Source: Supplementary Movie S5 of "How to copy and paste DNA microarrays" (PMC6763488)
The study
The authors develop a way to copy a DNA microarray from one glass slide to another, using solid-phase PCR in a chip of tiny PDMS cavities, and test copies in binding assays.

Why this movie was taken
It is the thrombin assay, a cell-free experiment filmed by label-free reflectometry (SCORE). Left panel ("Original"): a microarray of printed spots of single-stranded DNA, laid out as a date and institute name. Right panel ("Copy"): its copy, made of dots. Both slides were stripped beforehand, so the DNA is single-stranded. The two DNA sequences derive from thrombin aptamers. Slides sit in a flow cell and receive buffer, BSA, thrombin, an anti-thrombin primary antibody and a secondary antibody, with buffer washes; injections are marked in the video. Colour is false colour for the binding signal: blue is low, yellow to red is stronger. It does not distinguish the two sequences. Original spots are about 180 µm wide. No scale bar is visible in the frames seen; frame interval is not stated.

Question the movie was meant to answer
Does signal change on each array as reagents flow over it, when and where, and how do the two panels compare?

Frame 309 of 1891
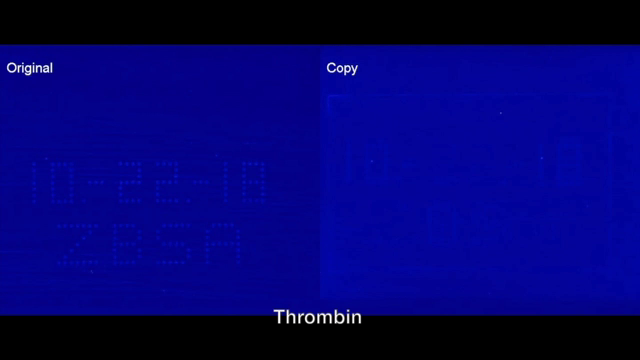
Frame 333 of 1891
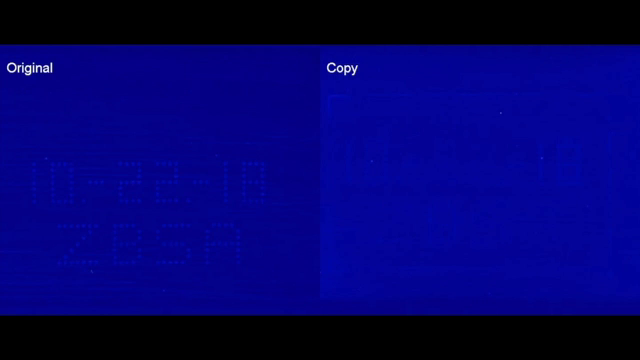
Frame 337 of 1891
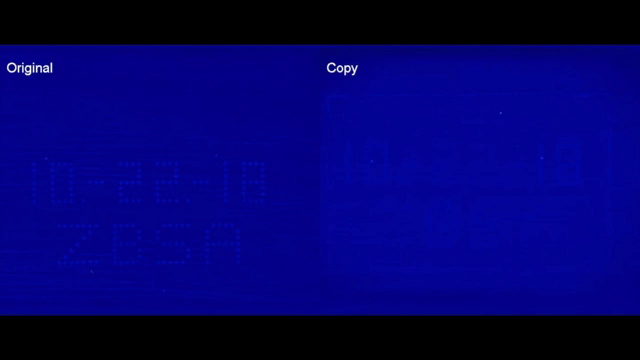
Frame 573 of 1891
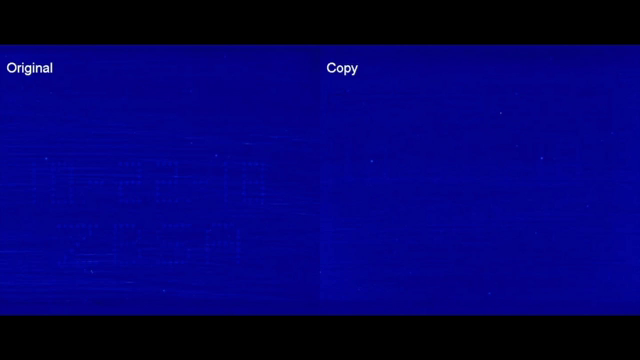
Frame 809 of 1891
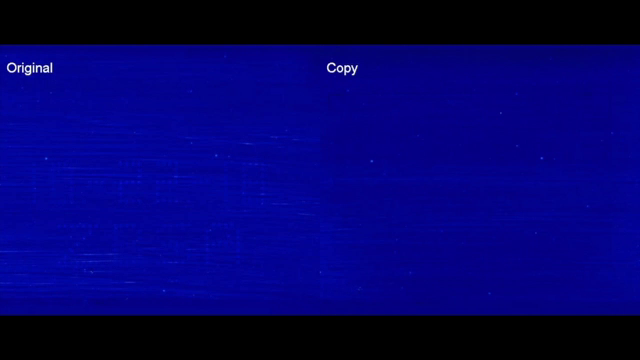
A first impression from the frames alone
Label-free release sorts the printed characters into two groups, possibly the two aptamers. Seen: '22', 'Z' and 'A' retain more thrombin in the wash (about 39% against 30% of peak), then hold more primary antibody and lose none detectably. The same split appears in separate steps. The false colour does not encode sequence, so the grouping comes from binding behaviour. Established: known 15-mer and 29-mer thrombin aptamers differ in affinity and exosite. Inference: the array may reveal where each sequence was printed. Different print density could mimic this.

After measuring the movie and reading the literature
Washing alone reveals which DNA was printed where
On one array printed with two thrombin-binding DNA sequences, how firmly each spot keeps its antibody during rinsing identifies the printed sequence for 156 of 169 spots, while thrombin retention differs only on average and the copied array repeats the pattern only in part.

What could not be tested comes first: DNA density per spot, a replicate slide, and the raw reflectometry. The cause is therefore inferred, and the percentages are display units from compressed false colour.

The layout guess is right. Segmentation gives 71 spots in 22/Z/A and 98 elsewhere, the paper's own counts, and Fig. 2b prints exactly those characters in one colour. The two sequences, 89 and 103 nucleotides long, derive from thrombin aptamers.

The antibody wash carries the finding. At matched background, 22/Z/A keep 100.8±1.2% and the rest 96.0±2.0%. All eight green character units fall below all four magenta ones in 12 of 12 window pairs, and a threshold learned on one row of text classifies the other, 156 of 169 spots in all.

The thrombin wash is weaker. Mean retained fractions of 39% and 30% are reproduced, and row-stratified permutation gives p=0.006. But spots overlap, '8' behaves like '2', the adjusted class effect is marginal (t=1.9), the fast phase is quicker in 22/Z/A, and the first 60 wash frames show no difference. Only the late plateau differs.

The Copy repeats the antibody split in part. 22/Z/A retain more in 10 of 12 window pairs, but characters separate completely in 3 of 12, and the earliest pair reverses. The Copy's background also shifts during the main loss. In its best window, load-matched dots still differ, 81% v 74%.

Is it sequence or density? Apo-dCas9 binds 22/Z/A somewhat more, and antibody load predicts retention on the Original (t=5.1). Adjusting for it shrinks the gap from 0.048 to 0.030 but leaves it clear (t=6.9). I favour sequence at about 60%, with density and rebinding probably contributing. The dCas9 wash, a control without thrombin, gives a small opposite split in two of three windows. Secondary antibody added equally to both classes, for which I have no tested explanation. Which named aptamer is which cannot be told.

The paper reports the layout and a slightly stronger magenta endpoint, not release. Nearest in print is PMC13604723, where wash retention ranks thrombin aptamers on beads; unequal affinity of two thrombin aptamers is also known (PMC6391317). What is left is an unreported readout on one array: a new example of an expected behaviour.

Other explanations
1. Print density with rebinding or two-armed antibody binding: about 30% as main cause, likely a contributor. For: apo-dCas9 signal about 17-20% higher on 22/Z/A; load predicts retention on the Original (t=5.1) and within magenta Copy dots (rho 0.38). Against: the class effect remains after load adjustment on both slides (t=6.9 and 7.1; Copy in the best window). dCas9 is an imperfect density proxy.

2. Position in flow: about 5%. For: the lower row keeps more thrombin; row matters for antibody (t=3.2). Against: classes alternate along both rows and a threshold from one row works on the other.

3. Colour scale or background: about 5% for the Original antibody result, higher for the Copy, where background falls from 173 to 164 across the main loss and the first drop is equal in both classes. Against: Original windows are background-matched.

4. Length (89 v 103 nt) rather than aptamer motif: inseparable from sequence here.

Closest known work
Nearest: PMC13604723 (opened at passages): wash retention ranks 13 thrombin aptamers in order of SPR off-rate, and ranks two in a sandwich assay. Same principle; differs in using beads and qPCR, not an imaged array with antibody loss.
PMC6763488 (source, opened): same array, endpoint by sequence only.
PMC6391317 (opened at passages): HD22 binds thrombin tighter than HD1 (97.6 v 257.8 nM); solution, no array.
PMC3231252 (opened at passages): 15-mer and 29-mer as capture and detector on a microarray; no sorting by release.
PMC3775802 (opened at passages): SPR imaging of one thrombin aptamer; surface affinity depends on grafting density, which supports the density rival.
Left as new: the antibody-wash readout on this array.

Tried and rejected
Thrombin retention as a single-spot sorter: rejected, 71% accurate. Slower single off-rate in 22/Z/A: rejected by the fits.

My earlier Copy statement (0.830 v 0.760, AUC 0.79, all characters separated) used a window chosen after seeing the Copy's later wash onset. Over 12 window pairs it ranges from a reversed AUC of 0.43 to 0.79, so the claim is narrowed.

S4 control: dCas9 wash shows a small split in the opposite direction in two of three windows (AUC 0.37, p=0.003; 0.39, p=0.013) and none in the third (0.47, p=0.47). It does not mimic the antibody split, but it is not a perfect null.

Secondary antibody added equally to both classes (53.5 v 53.9), also at matched primary load. This was not expected from the higher primary load on 22/Z/A. The movie's endpoint ratio (1.18) is below the published one (about 1.29), so the colour scale may compress; not claimed.

The second thrombin rise (frames 130-170) coincides with a background shift; not claimed. Conversion to milliSCORE was not possible.

